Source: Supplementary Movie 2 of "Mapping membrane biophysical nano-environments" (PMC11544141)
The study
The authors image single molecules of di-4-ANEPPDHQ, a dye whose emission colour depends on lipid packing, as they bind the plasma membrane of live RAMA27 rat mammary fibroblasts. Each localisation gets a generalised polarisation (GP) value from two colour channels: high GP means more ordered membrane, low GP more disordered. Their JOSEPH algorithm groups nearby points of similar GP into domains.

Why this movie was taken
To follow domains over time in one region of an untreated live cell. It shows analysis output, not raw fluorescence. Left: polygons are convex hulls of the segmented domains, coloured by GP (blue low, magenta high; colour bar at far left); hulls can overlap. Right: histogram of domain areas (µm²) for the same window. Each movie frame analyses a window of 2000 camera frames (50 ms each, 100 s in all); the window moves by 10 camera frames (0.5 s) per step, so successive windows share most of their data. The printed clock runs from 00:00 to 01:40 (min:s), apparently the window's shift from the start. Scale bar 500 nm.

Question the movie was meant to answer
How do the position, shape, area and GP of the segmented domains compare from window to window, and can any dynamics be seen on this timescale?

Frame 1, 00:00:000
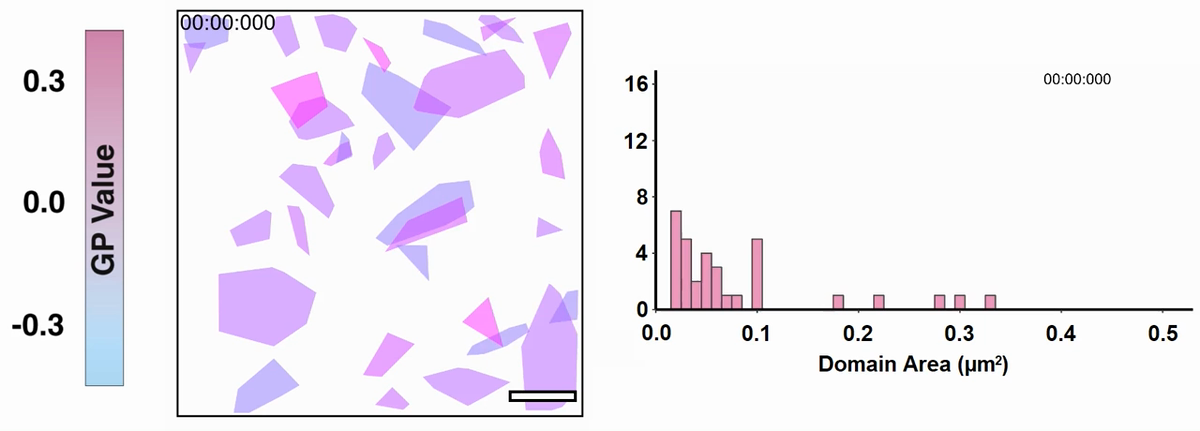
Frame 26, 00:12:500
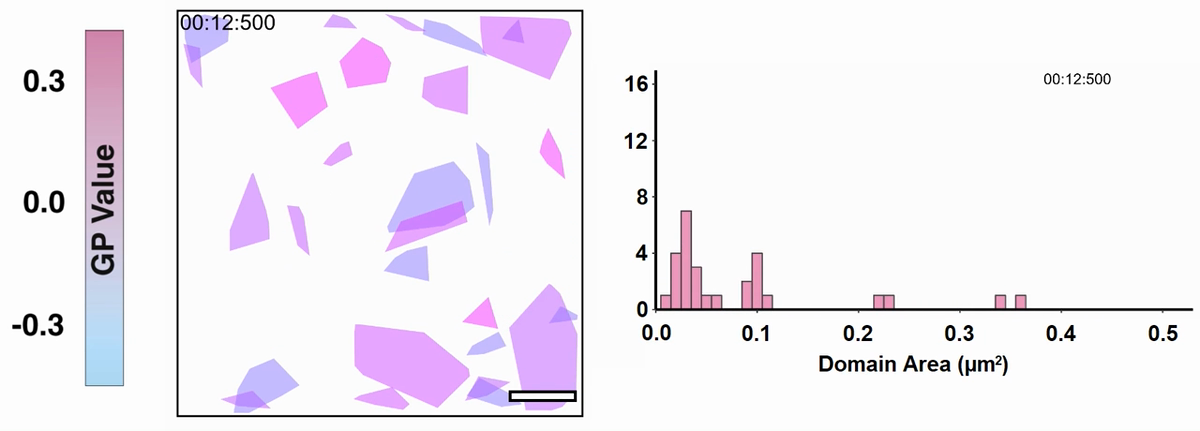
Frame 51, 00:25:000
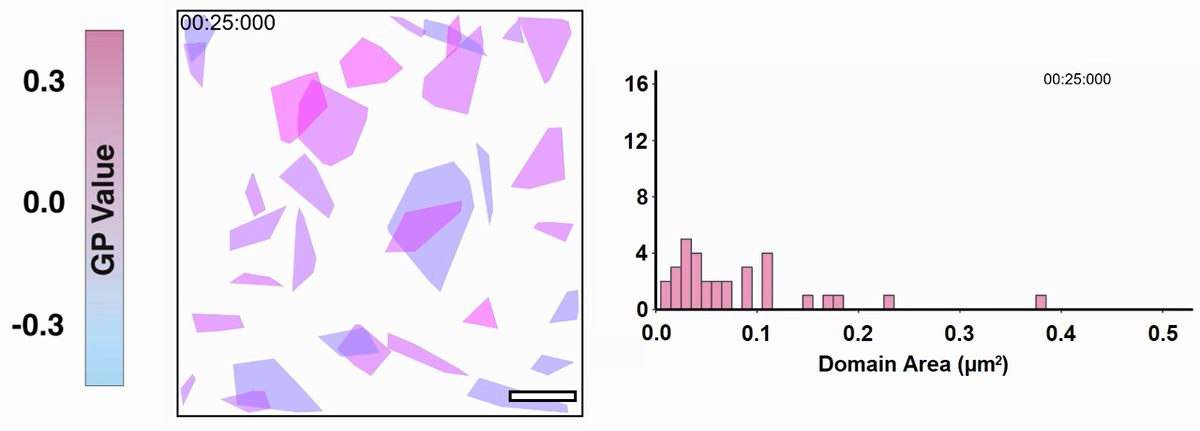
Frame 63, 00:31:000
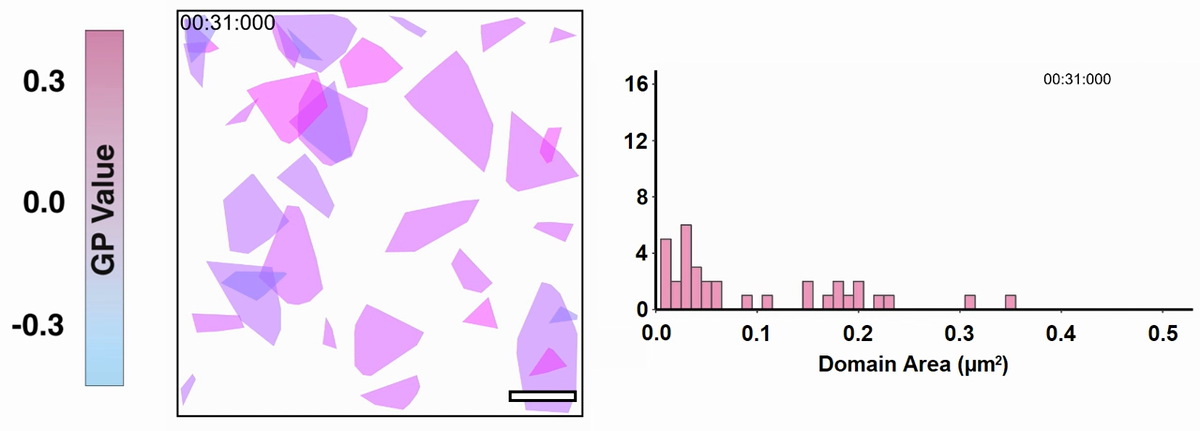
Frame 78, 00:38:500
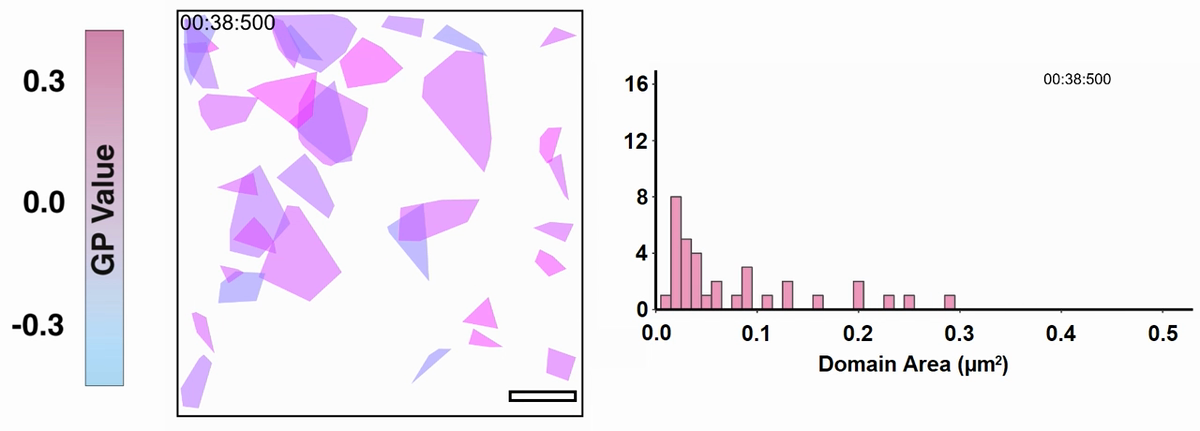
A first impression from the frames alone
Ordered sites recur at the same places in windows sharing no data. Seen in frames: an ordered patch in the upper left is mapped in nearly every window. Its main gaps are 70.5-71.5 s and 95.5-96.5 s, and it returns in place after both. A second ordered patch, seen nearby from about 12 s and lost near 56 s, has an ordered counterpart at roughly the same place in the last window. If the clock is the window shift, the first and last windows are independent, so shared localisations cannot explain this. Established: free lipids cross such a distance in far less than 100 s. Inference: a slower structure, such as an adhesion, caveolar cluster, cortical actin or local curvature, may template packing there. A fixed optical or channel-registration bias is the main alternative.

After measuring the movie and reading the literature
Three ordered patches keep the same corner points
In one region of one live cell, three patches of ordered membrane reappear at the same places at the start and end of the movie, but their outlines pass through the same points to within about 10 nanometres, which suggests fixed light sources or binding spots, or reused data, and not patches of freely moving lipid.

The claim is that ordered membrane patches recur in place in windows sharing no data, so something slower than lipid diffusion may hold them. What could not be tested comes first: the localisation table, detection times and photon counts are not available, there is one region of one cell, and only one nominally disjoint pair of windows (frames 1 and 201).

The recurrence is in the pixels, with corrections. Site A is ordered in 188 of 201 frames; its 70.5-71.5 s gap is as reported, but after the second gap the hull that returns is of lower class, shifted and overlapped by a low-order hull. Site B is present from frame 1, not from 12 s, and in 182 frames. A third site, C, is ordered in 169. First and last maps overlap above shifted copies for hulls of any kind (IoU 0.317 v 0.187) and for the most ordered (0.082 v 0.006), but not significantly at a looser ordered threshold (p=0.058).

I then used hull corners, which are individual localisations, to ask whether data are shared. I first pooled the whole map, saw a plateau and concluded that all windows share data. Splitting by place went against that. Outside the sites, sharing falls almost linearly with lag and only 1 of 82 corners is shared between first and last frames, which is chance. The windows therefore probably slide as captioned. At the three sites sharing does not fall: 0.21-0.29 from lag 80 to 195, and 6 of 26 at lag 200 (null 0.41, p<1/4000). By eye, 8 of 11 corners of their frame-1 hulls recur within about 10 nm. Two other ordered sites, D and E, lose their corners.

Inference: diffusing dye in an ordered lipid patch should give new corners in new data. Repeated points fit fixed emitters or binding spots with high-GP signal (about 55%), or localisations wrongly kept in every window (about 25%). Against the first, several emitters per site are needed, and Movie 1 without dye has only 7 puncta fixed through the movie in roughly 20 x 20 µm. Also, A, B and C were picked for persistence, and the counts are small.

Gaps of about 1 s carry no biology: such windows nominally share about 99% of data, so this is segmentation switching. For the same reason the paper's early IoU loss (Supp. Fig. 7b) need not be domain turnover (inference).

Seen: recurrence at 3 sites, wrong dates for B, repeated corners there and not elsewhere. Untested: cause, and any anchored ordered domain.

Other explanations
1. Some localisations are kept in all windows (processing error, or windows not as captioned). About 25%. For: the same corners at about 10 nm; stable extreme-GP hulls could keep their corners while other hulls re-segment, which would also lower sharing elsewhere; legends disagree on timing (10 frames = 0.5 s or 5 s). Against: near-linear loss elsewhere to the null near lag 200, and sites D and E falling to 0.

2. A slow structure (adhesion, caveolae, actin, curvature) ordering the lipids, sampled independently by diffusing dye. About 8%. For: windows probably disjoint; hull overlap above null; same places. Against: it predicts new corners, but 8/11 repeat; A returns at lower class and shifted. A structure that itself holds fixed dye-binding spots would fall under the leading reading.

3. Fixed optical or channel-registration bias. About 5%. Same place but new corners expected; the sites are small against a smooth optical bias (inference). Fig. 5 bilayers show no significant GP separation (P-Check p=0.68 and 0.11), but that is not the same field.

4. Chance or choice of persistent sites. About 7%. Against: nulls in checks. For: X>0.85 overlap p=0.058; small counts.

The 1-s gaps are a separate matter: such windows nominally share about 99% of data, so gap and return are segmentation switching.

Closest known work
PMC11544141 (opened; source, nearest on the data): same ROI and windows; argues for turnover under 100 s; does not report recurrence or repeated corners in what I read.

PMC10250379 (opened, passages; nearest on the idea): NASTIC defines membrane 'hotspots' where clusters overlap in space but not in time, and shows them for syntaxin-1A. Same: recurrence at a site. Different: protein trajectories with detection times, not lipid order.

PMC7662714 (opened, passages): in focal adhesions sphingomyelin and GM1 are slowed by protein-lipid interaction and, the authors postulate, not by microdomain formation. Relevant to an adhesion template; no GP map.

PMC8651516 (opened, passages): exchangeable polarity-sensitive dye with STED, long live-cell packing maps; no recurring-site analysis in the passages read.

PMC3957580 (abstract only): actin meshwork patterns lipid phases in model membranes.

Left as new: only the check that 3 sites in this one movie keep their corner points while the rest of the map loses them, which limits what the movie can show.

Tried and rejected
My first reading, that early and late windows share data throughout, rested on pooled corner sharing levelling at 0.07-0.10. Splitting by place showed that the plateau comes from A, B and C; elsewhere sharing declines to the null. That reading is withdrawn as the leading one.

Corner detectors: a check gave 45% sharing at lag 200 because mask edges made static corners; a check missed many corners; a check found none. All discarded; the version of a check was used after that, with lag 1 as positive control (0.78) and displaced copies as null. The lag >=190 distance spike is broader (about 2 px) than at lag 1 (0.5 px), which suits relocalisation better than identical data. A catalogue of first and last sightings was too prone to chance matches. Drift was not separately measured; repeated corners within about 1 px argue against visible drift.

